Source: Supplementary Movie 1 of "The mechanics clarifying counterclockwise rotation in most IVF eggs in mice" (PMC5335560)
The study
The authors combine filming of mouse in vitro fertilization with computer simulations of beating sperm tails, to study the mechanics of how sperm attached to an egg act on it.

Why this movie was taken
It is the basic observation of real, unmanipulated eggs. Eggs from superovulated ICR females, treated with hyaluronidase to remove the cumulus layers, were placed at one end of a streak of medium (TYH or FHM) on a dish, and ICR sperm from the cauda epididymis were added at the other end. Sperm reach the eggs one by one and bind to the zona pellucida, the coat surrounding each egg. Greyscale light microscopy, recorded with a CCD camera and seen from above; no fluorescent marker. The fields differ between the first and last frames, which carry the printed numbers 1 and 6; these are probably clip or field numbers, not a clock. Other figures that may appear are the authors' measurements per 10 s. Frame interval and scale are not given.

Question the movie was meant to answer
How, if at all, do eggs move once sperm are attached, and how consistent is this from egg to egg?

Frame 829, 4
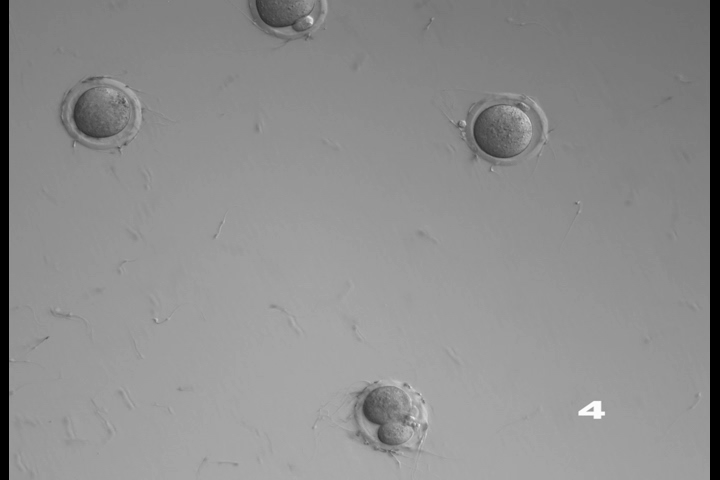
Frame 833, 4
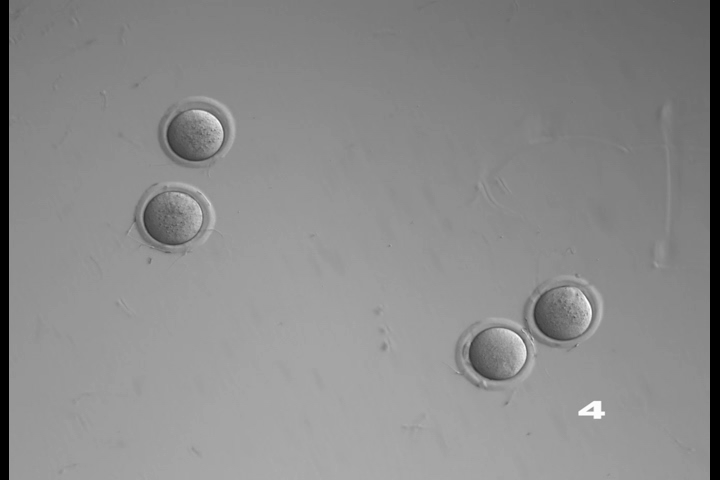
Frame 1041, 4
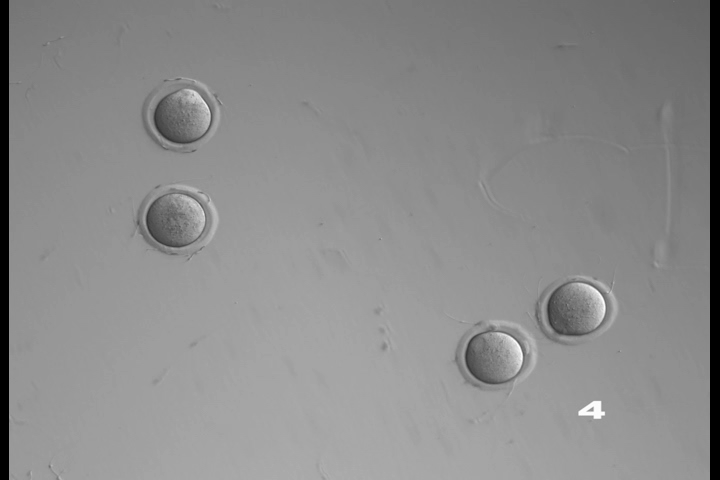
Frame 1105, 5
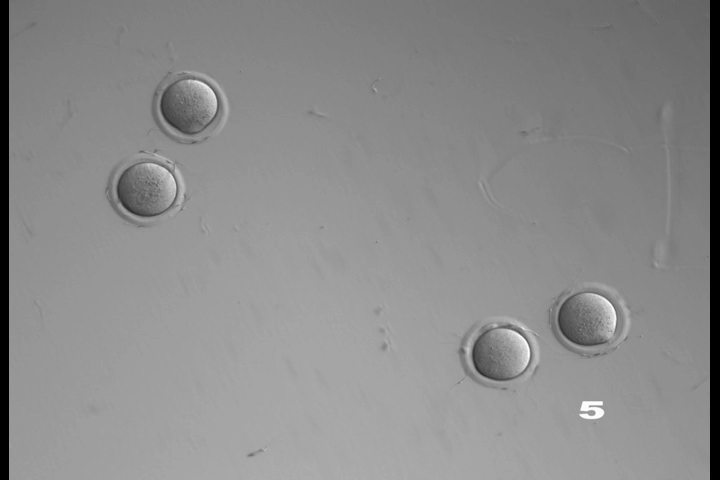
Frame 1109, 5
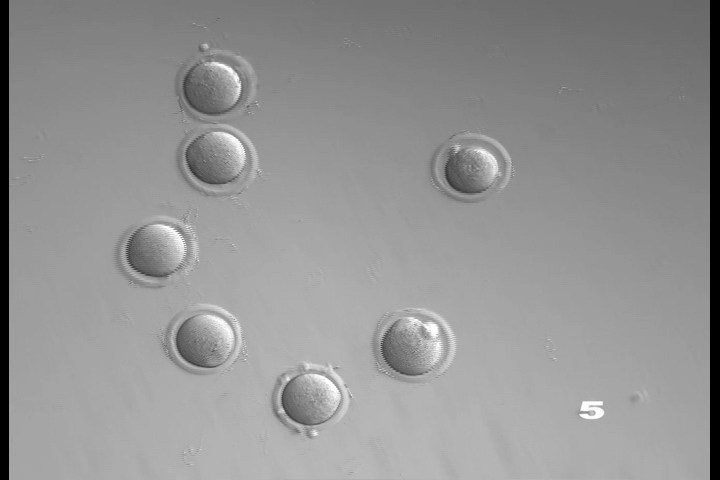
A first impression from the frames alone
One egg reverses its spin in continuous view, while its neighbour returns toward it. Seen: the egg turns clockwise by about 140 degrees, stalls around frame 1041, then turns counterclockwise with its zona, nearby bodies and granules moving together. The clockwise phase starts zona to zona and continues after the pair parts. The stall comes as the gap narrows again. Established: in viscous fluid, a counterclockwise rotor should push a close passive neighbour clockwise, like a gear. Inference: reversal toward counterclockwise on re-approach has the wrong sign for gear coupling. A change in the torque from the egg's own few sperm, through binding, detachment or reorientation, fits better. With few sperm, a single tail could tip the balance.

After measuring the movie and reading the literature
One sperm-driven egg reverses its spin
A mouse egg with a few sperm attached turned clockwise by about 140 to 180 degrees, stopped, and turned back in one unbroken clip, as did about 4 of 23 eggs measured in this movie; the paper already reports such reversals and explains them by sperm coming off and being replaced, although what tipped this egg was not shown.

Mouse eggs with sperm bound to their coat are turned by the beating tails, usually counterclockwise. Did one egg truly reverse in continuous view, and did its neighbour or its own sperm do it?

The cause cannot be tested here: sperm are unlabelled, some are out of focus, and none was added or removed. What is seen is the rotation.

The reversal is real in 1 of 4 eggs in this field. The lower-right egg turned clockwise by 143 degrees (zona) or 181 degrees (granules), then recovered more than 120 degrees, while the other three turned counterclockwise throughout. Zona markers draw unbroken V-shaped lines, and the clip has no cut. With a threshold of 20 degrees in both layers, about 4 of 23 eggs in clips 2-6 reverse: this one and one each in clips 3, 5 and 6 (clips 3 and 6 also in kymographs). The clip 5 egg was not checked by kymograph.

The first reader's timing is wrong. Clockwise spin peaks near frame 920 and is near zero at about 973-1000; by 1041 the egg already turns counterclockwise. The turn falls at widest separation, not re-approach. Gear coupling still fails, on better grounds: at contact this egg outspun its supposed driver, it was fastest when well apart, and it slowed threefold while the neighbour's spin was steady. Against this, the correlation with neighbour spin has the gear sign, though weak, and the clip 6 reverser had a neighbour at contact distance.

That leaves the egg's own sperm as the likeliest cause, by inference. One visible sperm persists through the turn and another is seen on both sides of it. A third loses its outward trace at about 946-958, but slowing had begun at about 925, so its loss did not start the change. The change is gradual, and the paper's own estimate of 0.34 rpm per sperm is small beside the swing. A single sperm tipping the balance is therefore not supported. Reorientation could not be resolved.

The source paper already has the phenomenon and the explanation. It says real eggs occasionally reverse, reproduces this by sperm replacement, and draws a third sperm setting direction. Supplemental Fig. 2 labels this egg -0.1 rounds per 10 s, near my net of -0.06 to -0.16, so that score hides two larger opposite phases. No reversal was shown in the three other movies opened. Searches found no other report. Verdict: true but mistimed, already reported in the source; low interest.

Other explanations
1. Gear coupling to the upper-right egg (about 7% as main cause). For: the sign fits in the opening phase, and one other reversing egg (clip 6) turned with a neighbour at contact distance, 71 px. Against: at contact (835-862) this egg turned -1.12 to -1.17 deg/frame and the supposed driver only +0.18 to +0.46; fastest clockwise turning came at 106 px; over 943-970 this egg slowed about threefold while the neighbour stayed at +3.2 to +3.4 and distance hardly changed; correlations with neighbour spin (-0.27 to -0.38) and gap (-0.29 to -0.37) are weak and autocorrelated, though the spin one has the gear sign. The close left pair both turn counterclockwise.
2. Tilt or rolling seen in projection (about 5%). Bodies enter and leave focus and the two layers disagree by up to 38 deg, so some roll is likely, but zona marks all round the rim reverse together.
3. Splice or mistaken marker (below 1%): checks.
4. Within the own-torque account: reorientation of persisting sperm without turnover. Neither shown nor excluded.
5. Outside flow or contact with free sperm or the dish (about 7%). Free sperm pass near the egg at about 943-970; not tested.

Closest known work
PMC5335560 (source; opened): same phenomenon, same explanation, and the idea that one more sperm sets direction (Fig. 2D). Left as new: only this egg's time course, the count of about 4 of 23, and that a net score hides two phases. PMC9040664 (opened at keyword passages): bound sperm rotate eggs, cumulus damps it; nothing on reversal found. PMC10336088 (not opened, abstract opening only): coupling between synthetic micro-rotors, relevant to rival 1 only. Searches in checks gave no other paper on reversal of egg rotation.

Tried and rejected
Gear coupling as driver. Stall at 1041. Splice. Loss of the 130-deg sperm as trigger: it comes after slowing starts. Tail reorientation: too few points. Simulation 4 hot spot: mostly counterclockwise, marker not trusted. Oil movie: drop positions tracked, spin not obtained. Clip 1 left out of the count because tracking is flat at about frames 142-178 with a jump after. A further clip 6 egg (163, 282) and a clip 2 egg (244, 190) gave turns that did not agree well between layers, and are not counted.

